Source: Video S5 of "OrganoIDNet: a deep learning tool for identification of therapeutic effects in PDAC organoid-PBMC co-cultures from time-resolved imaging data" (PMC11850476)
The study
The authors grow organoids from human and mouse pancreatic ductal adenocarcinoma, culture them with or without peripheral blood mononuclear cells (PBMCs), and follow drug responses with live imaging and automated segmentation.

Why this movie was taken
It is part of the description of the co-culture, in which organoids and pre-activated PBMCs lie together between two Matrigel layers. The legend says the PBMCs are given with Atezolizumab, an anti-PD-L1 antibody. The species is not stated; the text cites the movie beside a figure of patient-derived organoids with human PBMCs, so probably human. Single bright-field/phase-contrast view (Incucyte), no fluorescent dyes. Small bright cells are PBMCs. The green overlay is a software mask on objects recognised as organoids; elsewhere in the paper green means classed healthy and red unhealthy, by pixel brightness, but this legend words the colour differently. Images were taken every 4 h; the legend says 4 days in all. No clock is printed. Scale bar 200 µm.

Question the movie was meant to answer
How do organoids and PBMCs behave together over time, and how does the segmentation follow the organoids?

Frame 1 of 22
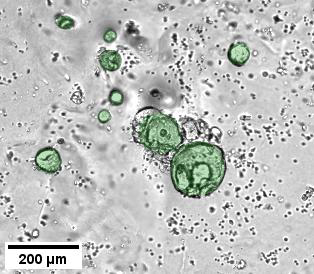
Pancreatic cancer cells, probably from a patient, are growing here as organoids: epithelial balls that keep some ductal character, often with cells sealed around a fluid-filled lumen. Around them lie pre-activated PBMCs, mainly lymphocytes with some monocytes. T cells among them can crawl through matrix, attach to tumour cells and kill with perforin and granzymes, unless PD-L1 on the tumour engages PD-1 and restrains them. Atezolizumab blocks PD-L1, so the experiment asks whether PBMCs gather on the organoids and damage them. This movie alone cannot separate the antibody's effect from that of the activated PBMCs.

At the start, most organoids look structurally intact. They range from about 35 to 150 µm across, with smooth, sharp rims; the largest holds several rounded compartments, probably lumens or folds of its wall. Its neighbour is more irregular, with a clear bulge and granular cells along its edge, and the vesicular mass between them, left unmasked, may be dying epithelium or clumped cells.

The PBMCs, roughly 10 µm across, are mostly dispersed singly or in loose groups in the matrix. Some already lie against the irregular organoid and beside a smaller one, but a single frame cannot tell recruitment from chance seeding.

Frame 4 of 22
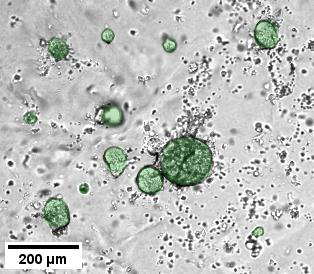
The two largest organoids merge, and the joint body then loses its lumens. Within about 4 h, one outline roughly 185 µm across encloses the compartments of both, as expected if contacting epithelia rejoin their cell junctions. By 8 h those compartments have given way to a dense, granular interior, and by 12 h the body has shrunk to about 150 µm. Lumen fluid has probably leaked out and the wall collapsed. Ductal organoids grown without immune cells can also inflate and suddenly collapse (PMC7903752), so immune injury is not required, though early damage or dead cells packing the cavity remain possible. The rim is still sharp.

A smaller organoid now touches it, after closing about 180 µm in 8 h. Another on the same side, now teardrop-shaped, probably comes closer too, while one on the opposite side edges away. One-sided sliding or deformation of the gel explains this better than attraction. A granular organoid about 60 µm wide, just beyond the joint body at 4 h, is gone at 8 h; it may have fused as well or left focus.

PBMCs now pile against the large organoid and fringe several smaller ones. This favours recruitment and adhesion over chance seeding, although matrix movement may also have carried cells there; killing is not shown.

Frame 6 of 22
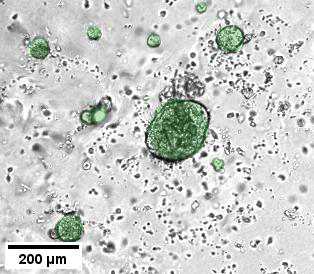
The large organoid fuses with the neighbour touching it. Within 4 h their boundary is gone and a granular, tapered end marks the former contact; by 8 h the joint body has rounded to about 180 by 175 µm. New junctions and cortical tension probably drive the rounding. Fusion explains the enlargement better than division, which is too slow. The teardrop-shaped organoid instead appears about 140 µm farther away at 4 h and is missing at 8 h. It lay well inside the view while the field barely shifted, so it more likely left focus than left the view or fused.

The loose PBMC column on the large organoid compacts into dense clumps at its surface, while the PBMC-fringed organoid beyond comes roughly 130 µm closer. PBMC clustering or local gel movement could explain both.

The fused rim stays mostly sharp and several PBMC-fringed organoids remain round, so contact has not yet caused obvious breakdown, though hidden death remains possible.

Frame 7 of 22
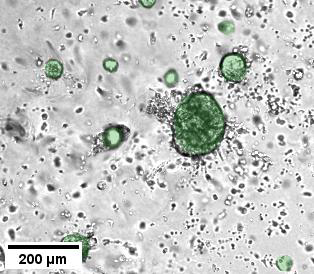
The large organoid is still being drawn toward its neighbours. After allowing for a shift of the whole field, it lies about 110 µm closer to the PBMC-fringed organoid and to a small organoid beside it, while its distance to the doublet barely changes. Uneven gel contraction or sliding is likelier than active crawling of the organoid; traction by activated PBMCs could contribute.

The PBMC clump has moved roughly 60° around its surface and loosened, so the compaction noted earlier was not lasting. Either the organoid rolled with it, or PBMCs dispersed and reattached. More PBMCs now roughen the rim, with fine radial streaks on one side, perhaps elongated cells or strained matrix.

The organoid narrows to about 145 by 180 µm, from reshaping, rotation or early shrinkage, but stays whole. The doublet now reads as one body with PBMC-rich points at both ends, suggesting fusion, although bright centres in several small organoids probably reflect a focus change. Killing remains unproven.

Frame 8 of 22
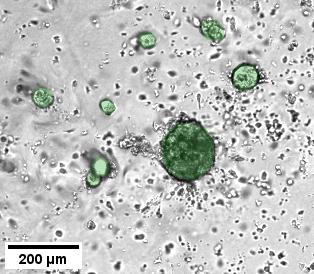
The PBMCs on the large organoid are now organised into a denser cluster that stays attached to it. The loose clump at its flank has become a tapering tongue reaching about 115 µm toward the doublet, and more cells crust the nearby rim. Activated lymphocytes commonly adhere to one another through LFA-1 and ICAM-1; that adhesion plus gel strain could draw out this shape, though some granules may be debris.

The large organoid keeps its area at about 150 by 170 µm, so the shrinkage I suspected is not continuing. Its denser, less textured interior could mean packed or dying cells, or a focus change, but its edge remains unbroken.

The fringed organoid now lies about 75 µm farther away, so its earlier approach was reversible, favouring shifting gel over sustained recruitment. The doublet shows two touching lobes again, so the fusion I suggested was incomplete or misread. The small organoid nearest the large one is no longer identifiable there; absorption or displacement is possible.

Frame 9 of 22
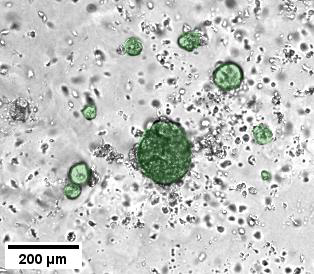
PBMCs now gather on a second face of the large organoid: a dense granular clump lies close to its flank, opposite the tongue, where the previous frame showed only looser cells. PBMC adhesion to one another or to tumour cells could build it in 4 h, but an existing cluster carried in by the gel, or debris, is also possible. The tongue persists but thins near the rim.

The large organoid becomes more egg-shaped, about 150 by 180 µm, and stays granular without shrinking or opening, so PBMC contact still has no clear structural cost there. The doublet has two distinct rims, confirming two touching organoids rather than a completed fusion.

The outermost organoid beyond the doublet is the exception. After allowing for field drift, its expected place holds an unmasked, granular, ragged clump. It may be breaking down, but PBMC covering or defocus could also hide its rim. Two newly masked bodies on the opposite side are more likely displaced, refocused or newly recognised than newly grown, since 4 h is too short for that.

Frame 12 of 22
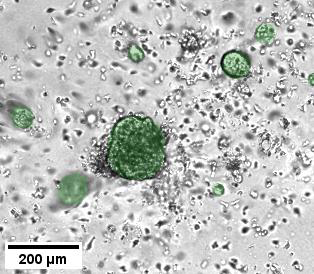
The PBMC tongue on the large organoid has collapsed into a broad, dense mantle along the flank facing the doublet. Over the first 8 h the organoid moved about 40 µm closer to the doublet, shortening the tongue, then both held position. PBMC traction or gel sliding could explain this. The clump on its opposite side was left progressively farther away, so it was not lasting recruitment. The organoid stays about 160 by 180 µm, with an unbroken edge and a new notch beside a domed lobe at its upper pole, so no collapse is evident beneath the mantle.

Two smaller organoids fare differently: one with PBMCs at its edge, beside the sharp-rimmed round organoid, and one on the side away from the doublet have lost their smooth rims. They become ragged granular clusters that persist for at least 4 and 8 h. Immune-driven breakdown is plausible, but PBMC covering or defocus remains possible. The round organoid beside the first keeps its thick, smooth rim, so damage is uneven.

The outermost organoid, beyond the doublet, shows the need for caution: it regains a round body, so the breakdown I suspected was probably misread. The doublet becomes one blurred outline, too defocused to call fusion.

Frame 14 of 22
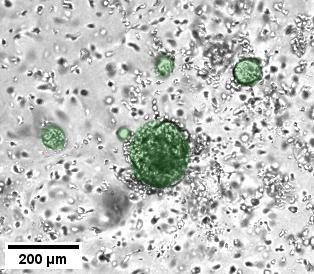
The gel around the large organoid is deforming unevenly, and the organoid gains a small neighbour. A body about 35 µm across comes roughly 35 µm closer and now touches it, without visible fusion. Surviving organoids on several sides approach by about 20-30 µm, whereas a ragged cluster on the side away from the doublet recedes by about 50-70 µm. Gel sliding or traction by activated PBMCs fits better than attraction between organoids.

The PBMC mantle loosens and thins along the flank. By 8 h its densest part lies near the lower pole, so cells probably moved, detached or were carried around. The organoid rounds to about 170 by 190 µm, keeping a domed lobe at its upper pole. This argues against collapse, although small bright cells now stud its surface near the small neighbour, where PBMCs could overlie or enter the epithelium.

Damage still seems uneven. The ragged cluster beside the sharp-rimmed organoid has not regained a smooth rim, and on that organoid's other side a granular clump occupies the expected place of a previously round one for at least 4 h, suggesting breakdown, PBMC covering or displacement. The doublet is unmasked but defocused, so its loss cannot be read as death.

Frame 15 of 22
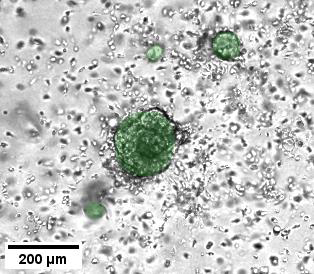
PBMCs now surround the large organoid more evenly, without visibly breaking it down. The clump on the flank facing away from the doublet becomes compact and presses against the rim, more loose cells line the opposite flank, and the lower-pole mantle persists. PBMC adhesion and local crawling probably contribute, although gel flow and a focus change could also redistribute the visible cells. The organoid keeps its size, about 165 by 190 µm, and most of its edge. More than 40 h after PBMCs first piled on it, and about 16 h after the dense mantle formed, contact has produced no net loss of tissue, though internal death could be hidden.

One lobe of the doublet is recognisable again as a smooth body beside a blurred mass, so the doublet's unmasking did not mean its whole epithelium had died. The small neighbour that touched the large organoid is now only a bright spot about 25 µm across, possibly shrinking, partly engulfed or defocused. The outermost organoid beyond the doublet has become a blur, probably displaced in depth, so its loss is not evidence of killing.

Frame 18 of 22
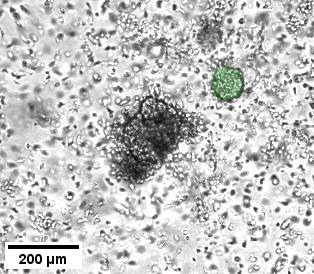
PBMCs now obscure most of the large organoid's rim, so its epithelial boundary no longer reads as one outline. For the first 8 h it stays whole, while PBMCs thicken around its upper pole and flank and a dark knob appears at its lower pole, where the blurred doublet had come alongside. Within the next 4 h the smooth rim breaks up, leaving a domed arc at the upper pole and a short stretch of one flank. Small bright cells stud the surface, and the knob becomes a distinct lobe, so joined doublet tissue probably contributes.

The organoid neither shrinks nor darkens at this step: its interior was already as dark and granular 4 h earlier. The software stops recognising it, and the authors read that mask loss as organoid death. T-cell killing with loss of cell junctions could produce it, and the broken rim is the strongest sign of damage here so far. PBMCs covering the surface could mimic it, however, and without a death marker killing is unproven.

The nearest round organoid comes about 80 µm closer in the first 4 h, then holds that distance; gel sliding is likelier than crawling. A dark clump pressed against it parts by roughly 70 µm between 4 and 8 h. The organoid remains round, though more granular and roughly 15 µm wider, perhaps from swelling, flattening or attached PBMCs, so damage remains uneven.

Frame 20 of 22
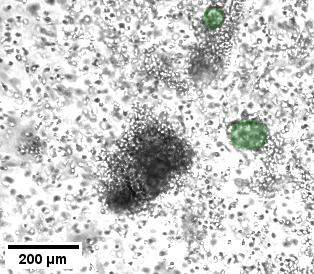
PBMCs and tumour tissue remain packed in one mass, and its epithelial outline keeps fading. The rim arc at the upper pole is faint by 4 h and gone by 8 h, when a loose cap of small bright cells lies there. Continuing immune injury could explain this, but the mass has not dispersed or shrunk. A smooth, dark oval with faint rounded compartments is now visible inside, probably surviving epithelium or part of the joined doublet. This favours PBMC covering, at least in part, over wholesale loss of the epithelium.

The nearest round organoid stays whole, widening slightly to about 105 by 90 µm with PBMCs beside it. Its gap from the mass grows by roughly 40 µm, and the dark clump is left about 85 µm farther from it, mostly in the first 4 h, so gel movement still explains spacing better than attraction. That clump now lies at the end of a dense PBMC column.

The newly masked, round organoid, about 60 µm across, came into view as the field shifted; it did not grow there. Its smooth rim, although PBMCs pack against it, shows that damage is still uneven.

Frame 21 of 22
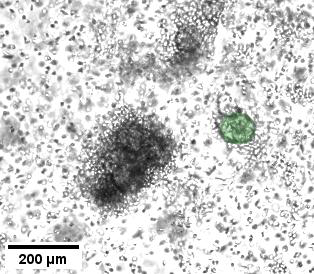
PBMCs and tumour tissue stay packed in one mass, and its last recognisable epithelium is now obscured. The smooth oval with rounded compartments gives way in 4 h to a patchy, granular interior, and small bright cells line the flank where its edge showed. PBMCs spreading over the surface, continuing tissue breakdown, or a focus change could explain this; many single cells also look crisper, so death cannot be inferred. The mass keeps roughly its overall extent, and a dark crease still separates its lower lobe, suggesting incompletely joined tissue.

The nearest organoid remains round at about 100 by 90 µm, so its earlier widening has not continued. Dark, slender cells crowd its rim, probably PBMCs, without opening it. Its gap from the mass grows by only about 10 µm, so the uneven gel movement is slowing.

The smaller round organoid is no longer recognisable. The shift of the neighbouring clump would leave it at the edge of the view, not clearly outside it. A body of similar width with only a partial rim now lies at the clump, studded with PBMCs; this may be the same organoid drawn in and covered, so neither departure nor killing can be concluded.

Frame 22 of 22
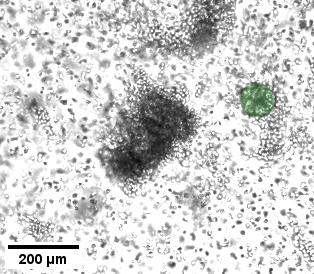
PBMCs and tumour tissue end the movie in the same compact mass, with no sign of dispersal. After allowing for a whole-field shift, the mass, nearest organoid and blurred neighbours keep nearly the same spacing, so the uneven gel movement has paused over these 4 h. The mass stays granular; no smooth epithelial oval returns, though a faint crease still marks the lower lobe.

PBMCs mainly change in local arrangement. A loose tuft reaches farther from the upper pole, and the mantle on the flank away from the nearest organoid looks thinner. Crawling or detachment is plausible, but nearby clusters have sharpened, so a focus change contributes.

The nearest organoid rounds to about 100 µm and loses the slender cells on its rim. The PBMC cluster at its flank was already there and keeps its place, though it now looks denser and more column-like. Days of exposure have therefore not visibly opened this epithelium. The mass may hide killing or surviving tissue, so its missing mask is not by itself evidence of death.

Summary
Pancreatic cancer epithelium forms cohesive, partly hollow organoids, while activated PBMCs move through or with the surrounding matrix and cluster on some of them. From 0 to 12 h the two largest organoids merge and their visible lumens give way to a dense interior; by 20 h another neighbour has joined. The joint body darkens until about 28 h, then stays equally dark. PBMCs pile on it by 12 h and form a shifting mantle from 40 h, yet through 64 h it keeps its size and most of its rim. Some smaller organoids become ragged, PBMC-studded clumps from about 36-40 h while others stay round. Neighbours repeatedly approach and recede, so uneven gel movement explains spacing better than attraction. Between 64 and 68 h the large organoid's rim breaks up under a coat of PBMCs, without shrinking or further darkening, and a lower lobe, probably part of the doublet, stands out. An oval that looks epithelial shows inside at 76 h but is obscured by 80 h. At 84 h the mass is compact and slightly larger, and a nearby organoid is still round. Immune killing is plausible but unproven.

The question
Partly. PBMCs go from mostly dispersed (frame 1) to clustered on organoids (frames 4-15), and outcomes diverge: the large organoid ends as a PBMC-rich mass while its neighbour stays round (frames 18-22). The authors' legend presents the large organoid's mask loss as its death. The movie shows a lost outline, which fits death but also PBMC covering. With no death marker, and no matched control without PBMCs or antibody, it cannot settle killing or an Atezolizumab effect. The paper's untreated organoids (Video S4) also shift, and the largest darkens similarly, but they stay masked and smooth-rimmed; darkness alone is therefore not evidence of killing, whereas the broken rim is more telling.

Segmentation follows isolated, sharp-rimmed organoids well despite drift, and mostly leaves out PBMCs. It merges outlines when organoids fuse (frames 1-6) but loses blurred or PBMC-covered tissue. Masks fall from nine in frame 1 and eight in frame 12 to one in frames 18 and 22, although the large mass persists. Mask loss therefore does not equal organoid death.

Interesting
1. Organoid fusion coincides with lumen loss before the dense mantle forms. Fused organoids in Video S2, without visible PBMCs, keep compartments and enlarge, so fusion alone need not empty lumens; yet ductal organoids can also collapse without immune cells (PMC7903752). I am fairly confident of fusion, but unsure of the cause. Confocal imaging of ZO-1, F-actin and a death dye, with and without PBMCs, would test it.

2. Single PBMCs or small groups look larger and slightly more elongated by 44 h than at the start, and their density rises by about half between 56 and 84 h. This could mean blast-like activation followed by proliferation, though clumping, settling, focus, contrast and field drift could also contribute. Confidence is moderate for the shape change and low for proliferation. Labelled PBMCs tracked in 3D, CellTrace dilution and an organoid-free control would separate these.

3. The surviving round organoid, if its identity is right, widens from about 80 µm at 44 h to nearly 100 µm at 84 h and darkens, despite nearby PBMCs. The largest untreated organoid in Video S4 also widens and darkens, so this may be growth; swelling or flattening is possible. Low antigen presentation or poor T-cell access might spare it. Confidence is low to moderate. EdU, caspase-3, HLA class I, PD-L1 and CD8 staining in matched organoids would test this.

